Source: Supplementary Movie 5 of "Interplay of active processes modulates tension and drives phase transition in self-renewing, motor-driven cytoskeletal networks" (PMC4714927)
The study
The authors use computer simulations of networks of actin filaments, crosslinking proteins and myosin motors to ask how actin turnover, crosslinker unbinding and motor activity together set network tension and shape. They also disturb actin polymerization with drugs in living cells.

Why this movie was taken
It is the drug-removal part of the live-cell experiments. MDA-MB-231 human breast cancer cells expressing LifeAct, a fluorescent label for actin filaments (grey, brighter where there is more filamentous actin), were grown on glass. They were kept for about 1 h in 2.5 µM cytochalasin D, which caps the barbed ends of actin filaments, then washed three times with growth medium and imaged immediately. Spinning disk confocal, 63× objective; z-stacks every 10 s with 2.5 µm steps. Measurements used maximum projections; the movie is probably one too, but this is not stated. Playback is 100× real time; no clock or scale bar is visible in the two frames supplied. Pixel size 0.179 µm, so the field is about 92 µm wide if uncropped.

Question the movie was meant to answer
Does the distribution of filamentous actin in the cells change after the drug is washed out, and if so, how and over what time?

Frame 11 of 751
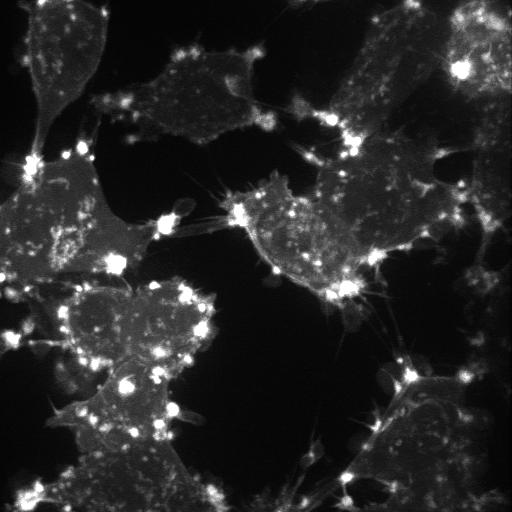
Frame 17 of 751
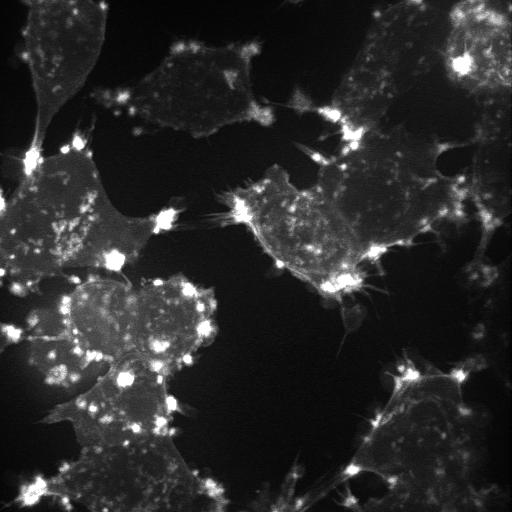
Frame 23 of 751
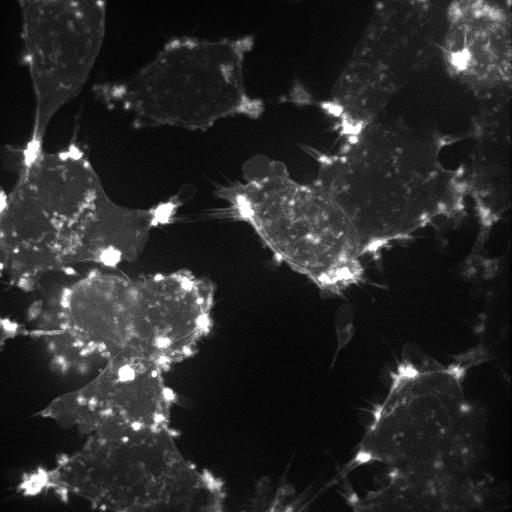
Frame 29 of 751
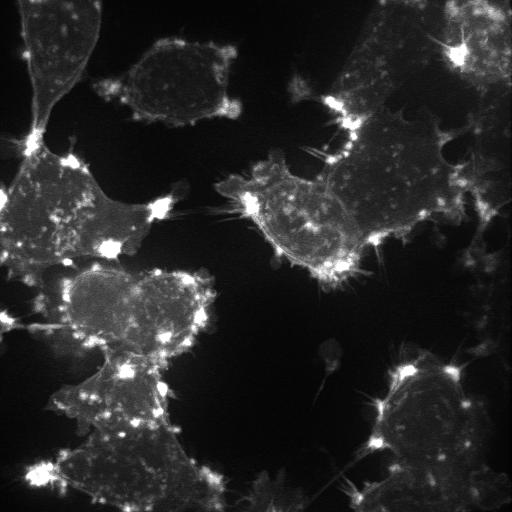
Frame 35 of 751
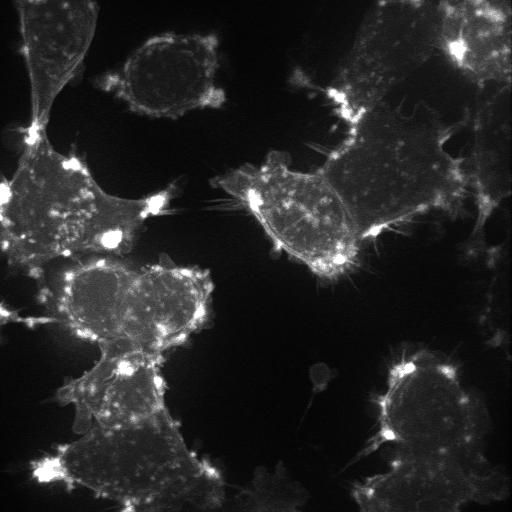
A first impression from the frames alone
A surge of contraction and link breakage comes before the foci disperse. Seen: cells at frame 1 still have concave edges and long tethers after about 1 h in drug. Over roughly the next 6-8 minutes the isolated cell becomes nearly round, the lower-right cell loses its long fibres and several links vanish, while many large foci are still compact. Inference: the first effect of returning polymerization may be to reconnect a fragmented network so that motors can pull on the whole cell, with dispersal of aggregates only later. This would mean force recovers before architecture does. Shear from washing, light or residual drug effects are alternatives.

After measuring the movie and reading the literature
Two cells contract before biggest actin clumps vanish
In the first 5-9 minutes after an actin-blocking drug is washed away, two measured cancer cells pull in their corners while their largest actin clumps last minutes longer, but a similar contraction follows adding the drug, so the cause is not known.

The deciding tests, a mock wash containing drug and measurements of force and myosin, are not available, and the one usable specificity check went against the first reader's mechanism. In Movie 4, as drug is added, a long link snaps by frame 5, 1 cell falls from 27,787 to 15,360 px by frame 13, and its rim brightens as it shrinks. Contraction, link loss and a bright rim are thus not specific to drug removal.

What is seen is real but small in number. Two of about eight visible cells clearly pull in after washout. One frame is 10 s, from matching Fig. 7g. The isolated cell holds its area for about 200 s, then loses about 30%, with its midpoint at frame 30, and becomes rounder. The lower-right cell's upper corners approach steadily from 10.8 to 5.6 um by frame 55. Drift does not explain this. Links break over frames 9-37, several before the isolated cell shrinks, so recoil after lost anchors is possible. Total cell area in the field changes by only about 7%, so it is not a field-wide surge.

"Before the foci disperse" is half right. In both cells a large focus outlives the contraction. But field focus area falls from frame 1, and in the isolated cell it had dropped by over a third before shrinkage.

In the isolated cell, an actin rim brightens before area falls: half-rise at frames 23-25 against half-fall at 29-31 in all 8 wide-rim settings over two broad arcs. Narrow rims and a narrow arc are too noisy, solidity begins to change at frame 19, before the rim, and the lower-right cell could not be measured. One cell in projection cannot establish that cortex precedes pulling, and "force before architecture" is not shown.

The source measures declustering; Fig. 7g pictures this order in the lower-right cell without the text found discussing it, and Fig. 4's simulation keeps stress low when turnover returns. In live latrunculin washout (PMC5070803) filaments connect before node centres vanish, and after cytochalasin B (PMC4847871) cortex is among the earliest structures to return. What remains new is the contraction of two cells while large foci persist. Regrown cortex pulling is the leading account at about 40%, an inference; medium change and anchor loss are serious rivals.

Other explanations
1. Response to changing the medium, by serum, temperature or handling (about 25%). For: Movie 4, a fluid change that adds drug, breaks a long link at frames 3-5 and takes 1 cell from 27,787 to 15,360 px by frame 13; stage drift is fastest during the contraction, as in thermal settling. Against: drug entry alone can explain Movie 4; the isolated cell starts shrinking about 4 min after imaging starts, late for direct shear.
2. Loss of anchors, then recoil under existing tension (about 25%). For: several links go first; last right-hand thread 17-19, solidity onset 19, area onset 25. Against: shrinkage is gradual, tau about 39 s, not a snap; slow recoil is not excluded.
3. Light damage, mitotic rounding, ordinary motility (about 10%). Against: cells stay active for 2 h and two contract in the same window. No untreated movie is supplied.
4. Drift, display or repeated frames: rejected.

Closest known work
Nearest: PMC5070803 (opened), live latrunculin A washout. Same: filaments grow from nodes and connect within minutes, node centres disappear only later (about 13 min), edges become concave again. Differs: other drug; no whole-cell rounding or link breakage in the passages read; force not measured.
PMC4847871 (opened), cytochalasin B washout in chick fibroblasts. Same: cortex and ruffles return earliest, concurrent with loss of actin patches; cortex in 82% at 5 min. Differs: fixed cells; spread shapes recover; no contraction phase in the passages read.
PMC4714927 (source, opened): same movie; declustering measured, contraction only pictured.
PMC5584170 (abstract only): rings without polymerization cluster instead of contracting; related principle.
PMC3787384: could not be opened.
Left as new: only that 2 cells contract during cytochalasin D washout while their largest foci persist.

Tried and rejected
Rim timing in the lower-right cell: segmentation failed, no result. Narrow-rim and narrow-arc timings in the isolated cell: mostly too noisy to order events. Rim brightening as a sign of regrowth: rejected as a specific sign, because it also accompanies contraction on drug addition. First segmentation of the isolated cell merged neighbours and was replaced. Half-loss times for 85 foci discarded because the tracker jumped between foci. A synchronous surge was rejected: the lower-right cell contracts steadily and field area changes little. Searches for contraction or traction overshoot after washout found no direct match; the collection is incomplete.

